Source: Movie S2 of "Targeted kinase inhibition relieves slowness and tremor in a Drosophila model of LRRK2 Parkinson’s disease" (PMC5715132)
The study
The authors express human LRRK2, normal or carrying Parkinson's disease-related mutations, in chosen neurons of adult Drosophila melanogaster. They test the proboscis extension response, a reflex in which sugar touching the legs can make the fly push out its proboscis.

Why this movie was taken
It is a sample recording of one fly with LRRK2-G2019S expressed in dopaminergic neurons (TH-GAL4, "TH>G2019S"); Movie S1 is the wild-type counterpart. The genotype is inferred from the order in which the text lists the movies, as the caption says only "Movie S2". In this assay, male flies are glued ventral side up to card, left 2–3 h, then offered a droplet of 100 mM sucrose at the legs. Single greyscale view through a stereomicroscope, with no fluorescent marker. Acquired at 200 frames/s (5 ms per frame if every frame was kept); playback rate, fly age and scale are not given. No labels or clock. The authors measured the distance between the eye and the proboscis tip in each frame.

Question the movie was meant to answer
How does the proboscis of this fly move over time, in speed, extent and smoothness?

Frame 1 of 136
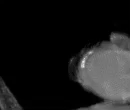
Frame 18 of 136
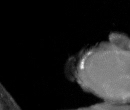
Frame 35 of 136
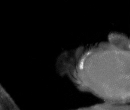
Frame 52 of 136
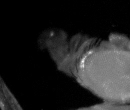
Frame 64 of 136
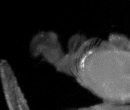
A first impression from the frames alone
The foreleg moves back and forth before it swings in, and its reversals roughly match the surges and slowing of the proboscis. Seen: in the sampled frames the limb edge withdraws by about frame 12, returns a little by 16, withdraws again by 24-28, advances to 39, withdraws by 43, advances to 52, dips slightly at 55, then swings in steadily. The advance at 28-39 overlaps the first rostrum surge (29-41), the withdrawal near 43 overlaps the slow phase (41-46), and the next advance overlaps the second surge (47-52). The notes treated leg and proboscis as separate until frame 58. Inference: leg and proboscis motor pools may share a fluctuating command, or whole-body rocking may couple them mechanically. Roughly 12-17 frames separate successive withdrawals (about 60-85 ms if every frame was kept), so a tremor-like rhythm is possible but rests on very few cycles.

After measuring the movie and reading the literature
Fly leg wavers; link to proboscis unproven
In one glued fly the front leg really pulls back three times before it swings in, but only one of those three pull-backs comes with a backward movement of the mouthparts, so the film does not show that leg and mouthparts are linked.

A hungry fly pushes out its proboscis when its legs taste sugar. The paper asks whether LRRK2-G2019S in dopamine neurons makes this reach slow and shaky. The first reader proposed that a wavering foreleg shares its surges and pauses.

The evidence against a general link comes first. Before its swing-in the leg withdraws three times, and only one of the three comes with a proboscis retreat; two happen before extension starts, so only one is an informative test. Taking out eight frames around that event lowers the leg-proboscis velocity correlation from 0.57 to 0.09. Over frames 65-101 it is between -0.12 and 0.25. A leg trace from the wild-type fly matches this fly's proboscis equally well or better in 22% of alignments, although the opposite pairing never does.

The leg movement itself is real. Its edge reaches withdrawn positions at frames 11, 26 and 44, with swings of 1.5-7 pixels against 0.3 pixel residual noise. An unbroken two-frame lamp flicker argues against single missing frames. Intervals of 75 and 90 ms are too few to call a tremor.

The one shared event is also real in the pixels. Near frames 39-44 the leg pulls back about 5 pixels and a bright spot on the mouthparts about 3, while the head is nearly still. The proboscis does not stop: it keeps lifting and only its outward motion reverses. Correlations of 0.50-0.68 over frames 29-58 have surrogate p of 0.06-0.22; a narrower window chosen afterwards gives up to 0.80 and p down to 0.016. A second joint reversal near 107-109 occurs when leg and mouthparts apparently touch. These favour coupling and are not dismissed.

I think it about even that leg waving simply overlaps a staged reach. Wild-type flies lift the rostrum and then extend the haustellum, fitting the two surges seen here, and waving legs are described in similar tethered flies. Coincidence, body mechanics, sugar contact and a shared command all remain untested: thorax and drop are out of view, and there is one fly per genotype. In the wild-type movie the correlation is 0.44 with two-sided p 0.30, so it shows neither presence nor absence.

All five figures were opened; only Fig. 4 shows movement, and only of the proboscis. S3 and S4 mark eye and tip alone. What is left as new is a description of one fly and one joint event, without a cause.

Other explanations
1. Body mechanics or haemolymph pressure (about 20%). For: lag 0-1 frame; head and leg shift together at 19-28. Against: head moves 0.3 px at 39-43 while the leg withdraws about 5 px; removing head motion leaves r unchanged in 29-58. Thorax motion, pressure: untested, out of view.
2. Shared fluctuating neural command, including a G2019S tremor reaching the leg (about 12%). For: the joint reversal without head motion. Against: little correlation in 65-101 and r 0.09 without 39-46. No neural recording.
3. Leg movement changes sugar contact, or the offered drop pushes the leg (about 15%). For: legs carry the taste neurons. Unknown: no drop is visible in this field, so it cannot be tested; 0-1 frame lag is short for a taste reflex (inference).
4. Tracking artefact (about 3%). The authors' arcs shrink at the dim tip in 43 and 47, and my outline and their arc disagree over 38-44. Against: the bright spot and flicker-corrected leg still reverse.

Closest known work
Nearest opened: PMC7316511 (passages): tethered flies reach the proboscis to sugar touched by 'waving legs', using taste and leg proprioception. Same: legs wave while the proboscis reaches. Left as new: only a frame-by-frame description of one fly in which 1 of 3 leg withdrawals coincides with a labellar reversal; no mechanism.
PMC5715132 (source, opened): same movies; proboscis slowing and tremor; no leg tracking.
PMC5315463 (passages opened): normal sequence rostrum lift, haustellum extension, labellar extension and spreading, which can account for a stepped tip trace.
PMC4393157 (passages opened): TH-GAL4 labels two DA-DNs plus TH-VUM; most DA-DN spike rates (7/8 cells) correlate with leg speed, but the title says they are not required. No LRRK2 or proboscis-coupling test in passages read.
PMC8694699 (passages opened): grooming leg sweeps and rubs at about 5-7 Hz; slower than the 75-90 ms intervals here.
PMC12844901: title and abstract only; rhythmic grooming leg movements.
Nine searches (22-24, 26-28, 33, 34, 38) showed no leg-proboscis velocity coupling in LRRK2 flies; openly licensed titles and abstracts only.

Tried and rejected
Repeated or single dropped frames: no evidence (9, 21); even-numbered losses would not show. Flicker or threshold artefact: rejected for the leg (10, 31). Head motion or frame shake as the cause of 39-43: rejected (15, 31). Coupling to rostrum lift: r 0.05 (31). Sustained coupling: not supported by leave-event-out (31), later frames (25) or one of two between-fly pairings (40). 10 Hz tremor: too few cycles. Leave-out of 26-33, 47-54 or 54-58 does not remove r (0.56, 0.55, 0.72), so only 39-46 carries it.
Limits: tip outline in 69-75 jumps as leg bristles enter its rows (25); a haustellum correlation over windows before it entered the box was undefined and ignored; the eye-rim template saturated at 23-28, so the antenna was used; the S1 tarsus tracker failed from frame 22, so the lower-leg edge was used (21). Two scripts crashed (10, 13) and were rerun.

